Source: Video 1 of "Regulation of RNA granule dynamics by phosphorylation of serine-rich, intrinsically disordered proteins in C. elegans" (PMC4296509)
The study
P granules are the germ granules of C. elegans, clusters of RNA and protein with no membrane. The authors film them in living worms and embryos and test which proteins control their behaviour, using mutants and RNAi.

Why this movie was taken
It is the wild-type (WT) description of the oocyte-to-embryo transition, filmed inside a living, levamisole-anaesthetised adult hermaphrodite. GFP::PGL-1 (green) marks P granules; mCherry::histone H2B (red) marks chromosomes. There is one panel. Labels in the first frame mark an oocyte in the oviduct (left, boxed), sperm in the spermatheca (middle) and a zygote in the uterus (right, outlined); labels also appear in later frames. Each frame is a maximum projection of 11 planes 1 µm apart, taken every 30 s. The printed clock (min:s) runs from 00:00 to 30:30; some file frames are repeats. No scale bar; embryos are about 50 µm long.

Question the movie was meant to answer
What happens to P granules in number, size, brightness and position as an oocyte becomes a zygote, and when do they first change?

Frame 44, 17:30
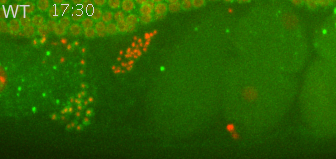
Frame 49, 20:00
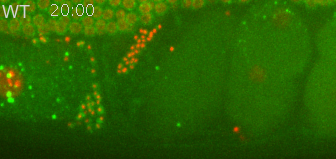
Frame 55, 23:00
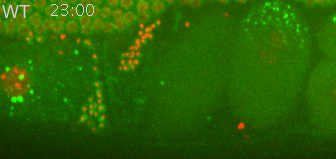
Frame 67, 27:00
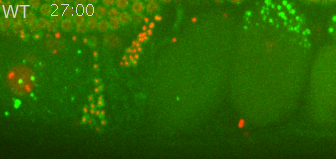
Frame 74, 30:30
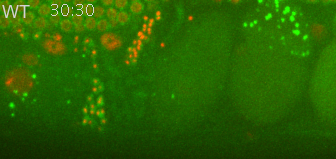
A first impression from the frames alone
A prophase oocyte seems to lose its fine PGL-1 specks before envelope breakdown. Seen: at 18:30-20:00 the next oocyte has many fine specks and grainy diffuse PGL-1, plus large granules at the nucleus. By 27:00-30:30 the cytoplasm is smoother with few specks, although H2B still fills a round nucleus. The boxed oocyte is already smooth with sparse granules at 00:00, and the grainy neighbour behind it at 09:30-12:30 contrasts with it. Inference: a pool of tiny assemblies may dissolve or be absorbed into larger granules during late prophase, so the first change in P granules would precede the breakdown-linked fading given in the summary. Bleaching and the focal shift near the end are alternatives.

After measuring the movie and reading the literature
Fine P-granule specks may thin before oocyte maturation
In one worm, the egg cell about to ovulate had much less fine texture of the germ-granule protein PGL-1 than the one behind it (1 pair of 1), hinting that small assemblies may go before the nuclear envelope breaks down, but the loss over time in a single egg cell overlaps a focus shift and is not proven.

What cannot be settled comes first. Showing that fine PGL-1 specks vanish before envelope breakdown needs stacks with focus held through the whole cell. This movie is a maximum projection, and its focus moves during the interval in question. From about 24:00 somatic nuclei enter above the oocyte, and its nucleus loses almost two thirds of its chromosome signal by 30:30 without shrinking. In the steadier minutes just before, 20:00 to 23:00, fine texture is flat.

The visible change is nevertheless there in this one oocyte. Texture falls from 3.7 to about 2.3 units, near the level of a granule-free zygote. Texture shared by successive frames, which excludes independent noise, falls from 4.6-6.6 to about 2.4-2.7, and spots from 56 to 24. H2B still fills the nucleus. The non-maturing germline shows no loss in the same measure and zygote brightness holds, so bleaching is unlikely. Spots fell faster than chromosomes up to 27:00, but not by the end.

The stronger evidence is one pair of neighbouring oocytes. In 10 of 10 frame pairs from 7:00 to 11:30, both blocks of the rear oocyte are grainier than all eight blocks of the boxed one. Exposure and display are shared. Two limits apply: the rear oocyte is the same cell later called 'next', so this is 1 pair from 1 worm; and the boxed nucleus was already losing H2B through most of those frames. The boxed oocyte was low from 0:30, with H2B still nuclear, but its earlier grainy state was never filmed. The rear oocyte's texture also went down and up again around ovulation, which is not a simple one-way loss.

What is seen is a difference in grain. That the grain is PGL-1 assemblies is probable but untested: bright and dark tails are nearly symmetrical, so yolk excluding GFP may contribute. Cause and mechanism are untested. Absorption into larger granules has no support; large granules dim too.

The source paper says oocyte granules disassemble shortly after ovulation and shows no earlier series. The nearest paper, PMC9434235, shows PGL-1 decondensing in oocytes under imaging stress. A stage-linked early step would be new; another study deliberately omitted the leading oocyte.

Decisive: full-depth stacks of the last two oocytes through breakdown, with a yolk marker and brief mounting, in several worms with and without sperm.

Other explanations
Focal shift alone for frames 46-74: fits the timing, lost chromosomes and dimming granules; does not explain the same-frame pair. 40%.
Depth, position or cell-to-cell difference in the pair: only one pair, and the neighbour region is at the frame edge and cell margin; all 8 boxed blocks, several near cell margins, were lower. 30%.
Loss belonging to envelope breakdown rather than before it: boxed spots and texture do fall from about 8:00; against, it was already low at 0:30-6:30. 25%.
Texture partly from GFP excluded by yolk or other organelles rather than PGL-1 assemblies: near-symmetrical tails (95th/5th percentile 6.5/-6.6 at 20:00); no marker tests it. 35% for a substantial part.
Imaging stress (PMC9434235 reports PGL-1 decondensing in mounted worms): for, mounted and levamisole-treated; against, the smooth oocyte was the one seen first and germline texture persisted. 15% as main cause.
Bleaching 5%: zygote, sperm and germline controls. Fusion into larger granules 5%. (Overlapping rivals, not summed.)

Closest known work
Nearest: PMC9434235 (opened, passages): PGL-1 and GLH-1 granules decrease in diakinesis oocytes when imaged late (60-90 min after mounting). Same protein, cell stage and direction; differs because it is stress-driven, diffuse PGL-1 rises and distal nuclei lose granules too. What is left as new: a possible stage-linked loss of the fine texture in the leading oocyte, from 1 pair.
PMC4296509 (opened, source): same movie, places disassembly after ovulation.
PMC8463931 (opened): heat decondenses PGL-1 in -2 to -5 oocytes; -1 not scored.
PMC13653271 (opened): PGL-1 in -2 to -5 oocytes; -1 left out 'to avoid any complications with active meiotic maturation'.
PMC9434171 (opened, passages): PGL-1 liquid-like in arrested oocytes; no maturation time course.
Eight searches gave no time-resolved report of PGL-1 loss before envelope breakdown; titles and abstracts of open papers only.

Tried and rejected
An earlier draft counted two oocyte pairs; there is one, because the grainy neighbour becomes the next oocyte. Region spot counts at a low threshold were noise-dominated and showed no trend (15-34 in the oocyte, 12-22 in a smooth zygote). The bivalent peak count was erratic. Registration jumped at single frames (e.g. 60), so groups of frames are used. Most boxed-granule tracks jumped to neighbours and are not used. Bleaching, held repeats and region size/position were checked. Not runnable here: full-depth stacks, a yolk marker, sperm-less females, further wild-type worms.

